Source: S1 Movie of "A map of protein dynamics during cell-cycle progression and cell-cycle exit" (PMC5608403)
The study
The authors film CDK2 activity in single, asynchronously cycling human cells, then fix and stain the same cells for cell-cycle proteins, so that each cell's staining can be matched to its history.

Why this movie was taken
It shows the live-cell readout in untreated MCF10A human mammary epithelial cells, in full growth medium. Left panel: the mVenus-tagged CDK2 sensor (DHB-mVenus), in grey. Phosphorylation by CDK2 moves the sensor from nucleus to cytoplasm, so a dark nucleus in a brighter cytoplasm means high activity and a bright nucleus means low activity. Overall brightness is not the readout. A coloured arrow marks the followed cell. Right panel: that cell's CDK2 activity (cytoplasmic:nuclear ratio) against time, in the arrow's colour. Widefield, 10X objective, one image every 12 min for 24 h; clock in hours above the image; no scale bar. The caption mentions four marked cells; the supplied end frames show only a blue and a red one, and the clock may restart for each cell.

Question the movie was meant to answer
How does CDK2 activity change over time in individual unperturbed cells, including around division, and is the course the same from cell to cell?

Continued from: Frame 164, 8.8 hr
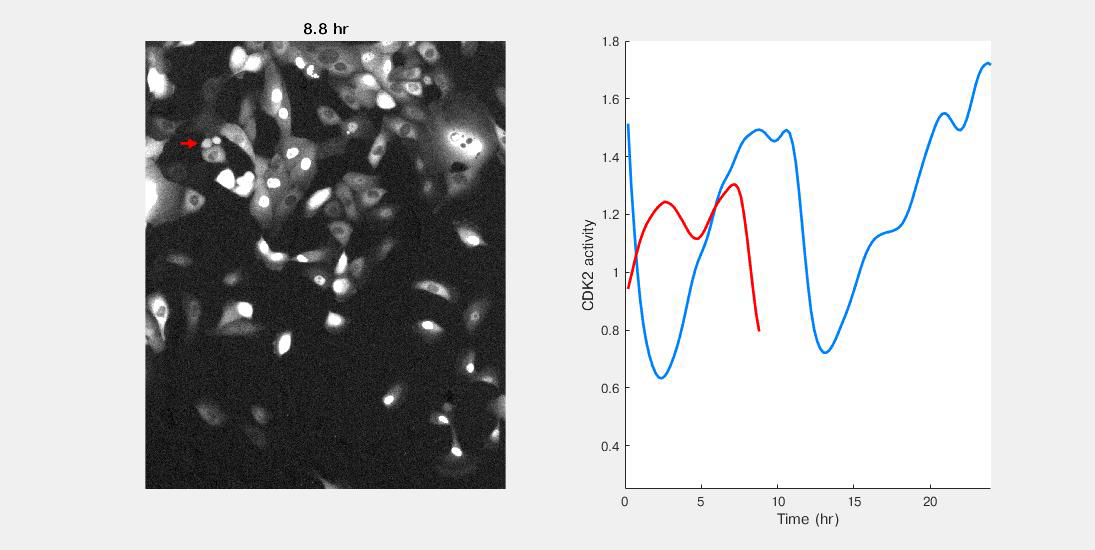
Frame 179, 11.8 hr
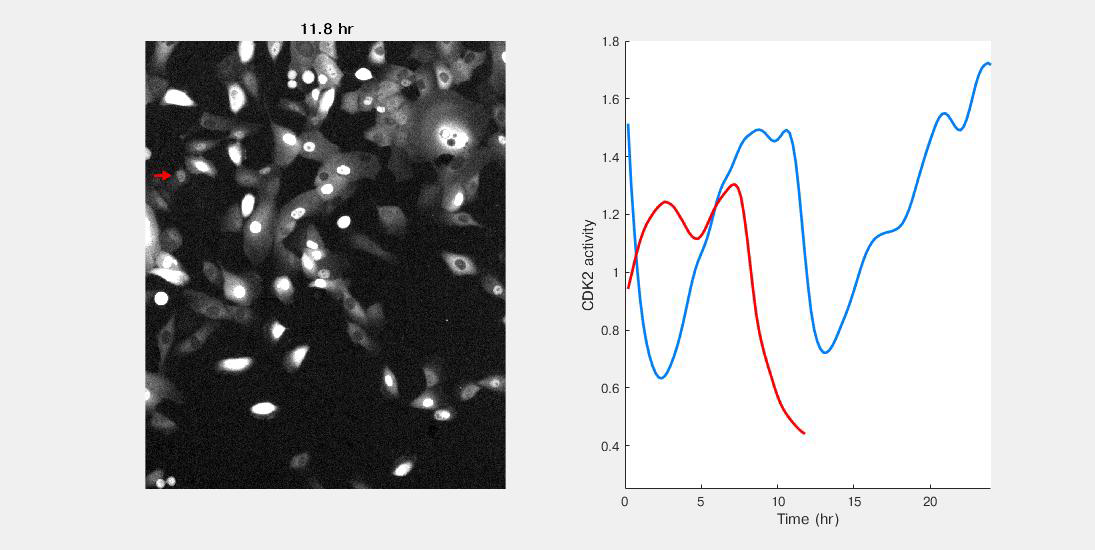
The tracked daughter leaves mitosis without rebuilding CDK2 activity, the first followed cell to do so. Its ratio keeps falling from 0.80 to about 0.44, fast until roughly 9.4 hr and then at a decaying rate. The first lineage turned upward about 2.5 hours after its mitotic fall began, at 0.63–0.72; this cell is still declining after 4.6 hours. By 11.4–11.8 hr it is small and dim, with a nucleus brighter than its surroundings.

Mitotic cyclin loss probably explains the early drop, while the slow tail suggests phosphatases return the sensor to the nucleus with little cyclin E–CDK2 opposing them. In other work, p21 inherited from a stressed mother produces this CDK2-low state; her earlier pause may hint at such stress. Crowding is less likely, since the cell moves clear of its neighbours. Quiescence or a long G1 both remain possible.

A new doublet near the flat cells at 9.8 hr suggests others still divide, while those flat cells keep the sensor in bright nuclei.

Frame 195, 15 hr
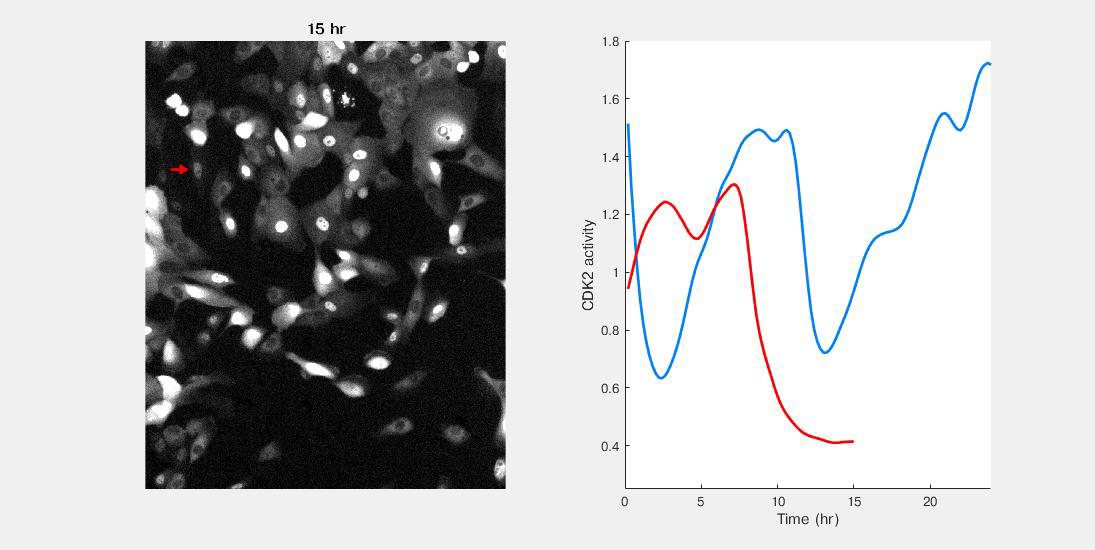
The tracked daughter settles into a CDK2-low state after mitosis, the alternative to the prompt rebuilding seen in the first lineage. Its ratio slips from 0.44 to about 0.41 by 13.7 hr and then stays flat to 15 hr, while its small nucleus remains brighter than its dim cytoplasm. At the same time after its mitotic fall began, nearly eight hours, the first lineage's daughter had already recovered to about 1.2.

The level floor suggests that phosphatases now keep the sensor dephosphorylated with little CDK2 to oppose them, probably because p21 is high or cyclin E is scarce. The sensor may be at its lower limit, hiding any further loss. The cell still has few contacts, so crowding remains an unlikely cause. Quiescence is now more likely than a short delay, but could be reversible.

Lower in the field, a cell with a dark nucleus at 13.4 hr is apparently replaced by a doublet at 14 hr, probably a division. Another cell near the top has fragmented by 13.4 hr and is probably dying.

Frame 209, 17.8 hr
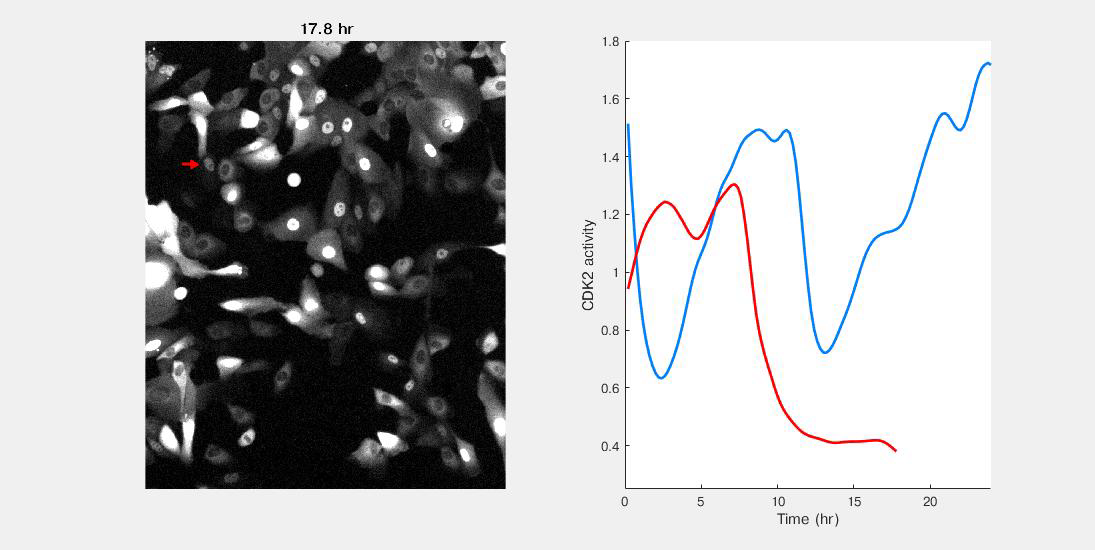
The tracked daughter stays in its CDK2-low state, so quiescence now looks likelier than a short delay. Its ratio holds near 0.41–0.42 until 16.8 hr, then slips to about 0.38, with the nucleus still brighter than the dim cytoplasm. This is more than ten hours after its mitotic fall began; by then the first lineage's daughter had passed 1.5. High p21 or scarce cyclin E probably leaves phosphatases unopposed. If the slip is real, 0.41 was not the sensor's lower limit, but end-of-trace smoothing or overlap with neighbours could produce so small a change.

Neighbours now lie against this cell, so contact could help maintain the low state, but it did not start it.

Nearby, a cell with a dark nucleus at 16.8 hr becomes compact by 17.4 hr and round by 17.8 hr, so it is probably entering mitosis after high CDK2. Large flat cells still hold the sensor in bright nuclei, so the same medium supports both cycling and low-CDK2 cells.

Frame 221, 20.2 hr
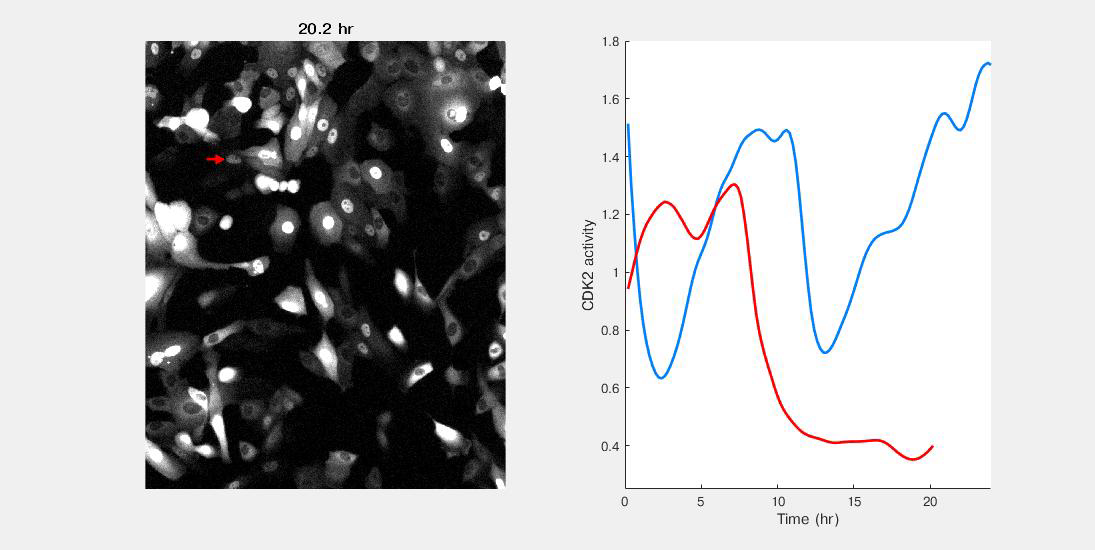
The tracked daughter remains in its CDK2-low state, and the small swing in its activity is not yet re-entry into the cycle. Its ratio keeps slipping to about 0.35 by 18.9 hr, so the earlier dip was not merely smoothing at the trace's end and 0.41 was not the sensor's floor. It then returns to about 0.40 by 20.2 hr. That is roughly 0.04 per hour, about a quarter of the first lineage's rebuilding rate, and only regains the old plateau. Cyclin E–CDK2 may be starting to escape p21, but a bright neighbour now lies against this cell, and its signal could raise the measured cytoplasm. More than eleven hours after her birth at 8.8 hr, quiescence remains likely.

Lower in the field, the division already noted in the first history can be followed through: a cell with a dark nucleus at 18.6 hr rounds up by 19 hr and gives two dim cells by 19.4 hr. The large flat cells still hold the sensor in bright nuclei.

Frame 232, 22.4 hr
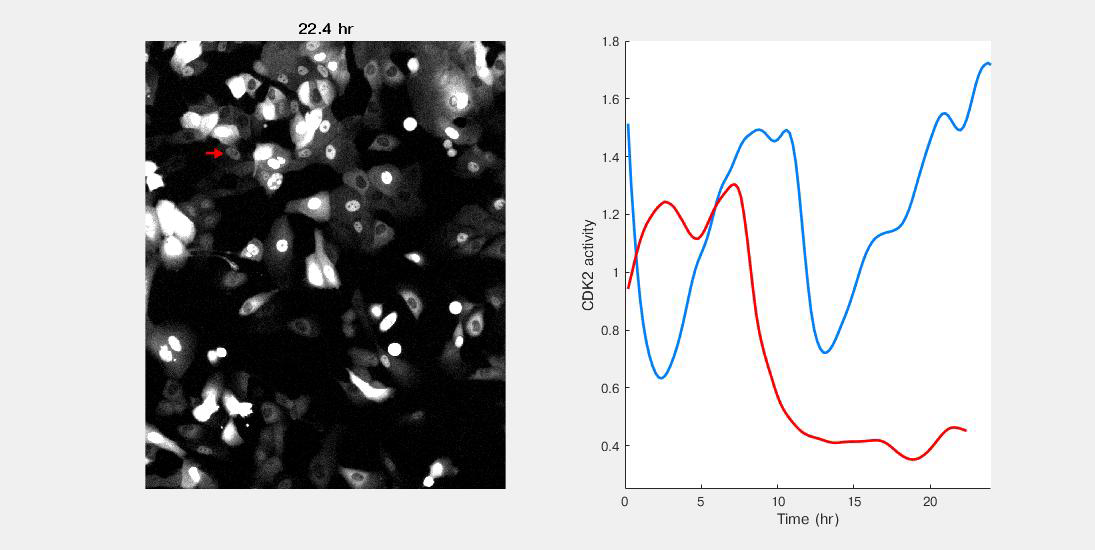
The tracked daughter's small rise in CDK2 activity stalls, so she has not re-entered the cycle. Her ratio climbs from about 0.40 to 0.46 by 21.6 hr, slightly above the old plateau rather than just regaining it, then eases to 0.45. Even this peak lies below the lowest troughs of the first lineage. Weak cyclin E–CDK2 may be rising without overcoming p21, since a committed cell would be expected to keep accelerating. Bright neighbours still crowd this small, dim cell, so their signal could account for much of the swing. More than thirteen hours after her birth, quiescence remains the best reading.

The culture around her still proliferates. The bright cell already seen dividing in the first history rounds up by 21.4 hr, is a doublet at 21.6 hr and spreads as two cells by 22 hr. Lower in the field, two other cells, round at 22 hr, become doublets by 22.4 hr, probably also dividing. Nearby, bright rounded bodies turn ragged with small fragments, probably dying. The large flat cells still hold the sensor in bright nuclei.

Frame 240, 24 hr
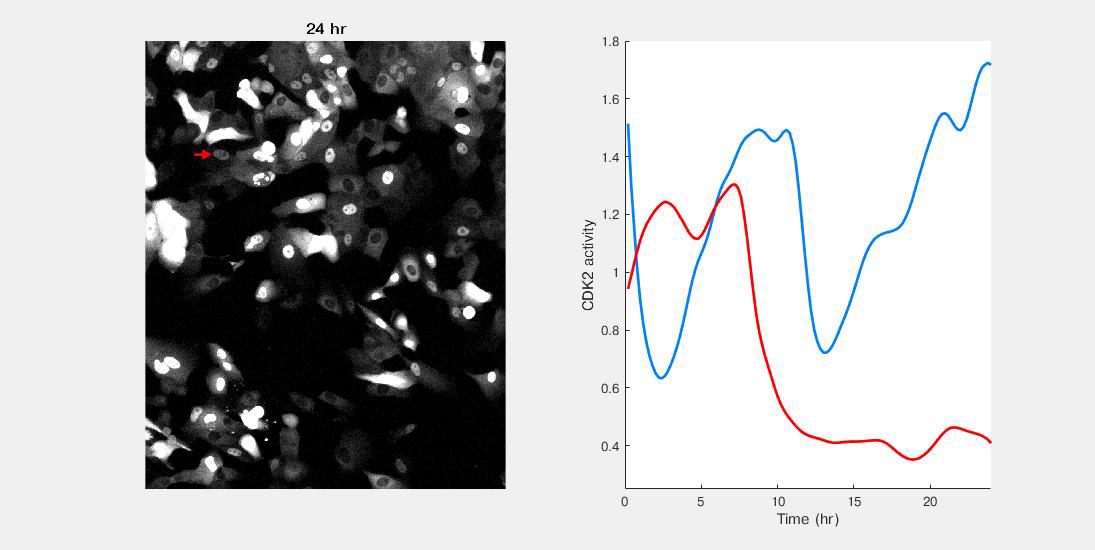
The tracked daughter gives back part of her small rise and ends the recording still CDK2-low, so that rise was not the start of a new cycle. Her ratio slides from about 0.45 to 0.41, close to her long-held floor, with the nucleus still brighter than the dim cytoplasm. Fifteen hours after her birth, p21 probably still outweighs any cyclin E–CDK2. Quiescence is the best reading: in other work on MCF10A cells, such unprompted CDK2-low cells express high p21 and can later re-enter the cycle (PMC6433297). This history shows neither.

Her neighbours keep cycling. Lower in the field, the two adjacent cells already seen dividing in the first history are round at 22.6 hr, doublets by 23 hr, and then spread into smaller cells, several with bright nuclei by 24 hr, the expected postmitotic CDK2 drop. One ragged cell among fragments persists, probably dying.

The course therefore differs between cells: activity falls at mitosis in both lineages followed so far, but one rebuilds promptly and the other stays low in the same full growth medium.

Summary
CDK2 activity in MCF10A cells reflects cyclin E/A–CDK2 working against inhibitors such as p21 and against phosphatases; DHB-mVenus leaves the nucleus as it rises. The movie replays one field four times, marking a different cell each time, so all four share medium and time, and neighbour events recur in every pass. The plotted lines are smoothed and begin each mitotic fall about an hour before the cell rounds.

The first cell divided at 1.2 hr. Its tracked daughter bottomed at 0.63, rebuilt promptly to about 1.49 and divided at 12 hr. The next daughter bottomed at 0.72, paused near 1.14 around 16–18 hr and reached 1.72 by 23.8 hr, undivided 12 hours after birth.

The second cell rose to 1.24, dipped, rose again and divided at 8.8 hr. Its daughter fell to about 0.41 and stayed at 0.35–0.46 until 24 hr, probably quiescent.

The third cell divided at 3.6 hr. Its daughter sank to 0.30 and stayed near there, nucleus bright, until about 10.5 hr, then rose to about 1.0 by 15 hr and 1.4 by 22 hr without dividing again.

The fourth, one of the flat cells in the cluster, kept a bright nucleus and a ratio of 0.36–0.43 for all 24 hours and never divided.

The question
CDK2 activity falls steeply around every division of a marked cell, but its course is not the same from cell to cell. The movie answers this clearly for four cells: after mitosis one lineage rebuilds within about an hour, one daughter stays low for 15 hours, one stays low for about seven hours and then re-enters, and one cell is low throughout. Work in MCF10A cells describes the same classes: most cells rebuild at once, and some pass through a CDK2-low, p21-high state they can leave (PMC6433297). The final frame shows all four traces, and the matching first frames show they arose in one field. Only one daughter per division is followed, neighbours have no traces, and four chosen cells cannot give the frequency of each fate. Nothing here reports p21, cyclins or DNA synthesis, so the cause stays open.

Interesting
1. The third cell's daughter held the deepest low of all, about 0.30, and still returned to high CDK2, whereas the second cell's daughter at about 0.41 did not return within the film. Depth of the low state therefore does not predict its length here. I am confident in the traces, not in the generality. Test by filming many CDK2-low daughters for 48 hours with an endogenous p21 reporter and phospho-Rb staining.

2. Mother and daughter in the first lineage ran the same course at different pace: the mother divided 10.8 hours after birth from a plateau near 1.5, the daughter paused, climbed to 1.72 and was still undivided at 12 hours. A higher ratio did not bring earlier mitosis. The pause could reflect p21, late cyclin A or overlap with a bright neighbour. Test with PCNA and cyclin A reporters.

3. The mother of the lastingly CDK2-low daughter lost activity from 1.24 to 1.12 some hours before dividing. In RPE1 cells, damage in the mother's S phase raises p21 that her daughters inherit (PMC5364389), and this dip might mark such stress. I have low confidence: it is one case, and brighter cells were pressing against her during part of it. Test with p21 and 53BP1 reporters across many mothers and both sisters, then in p21-null cells.

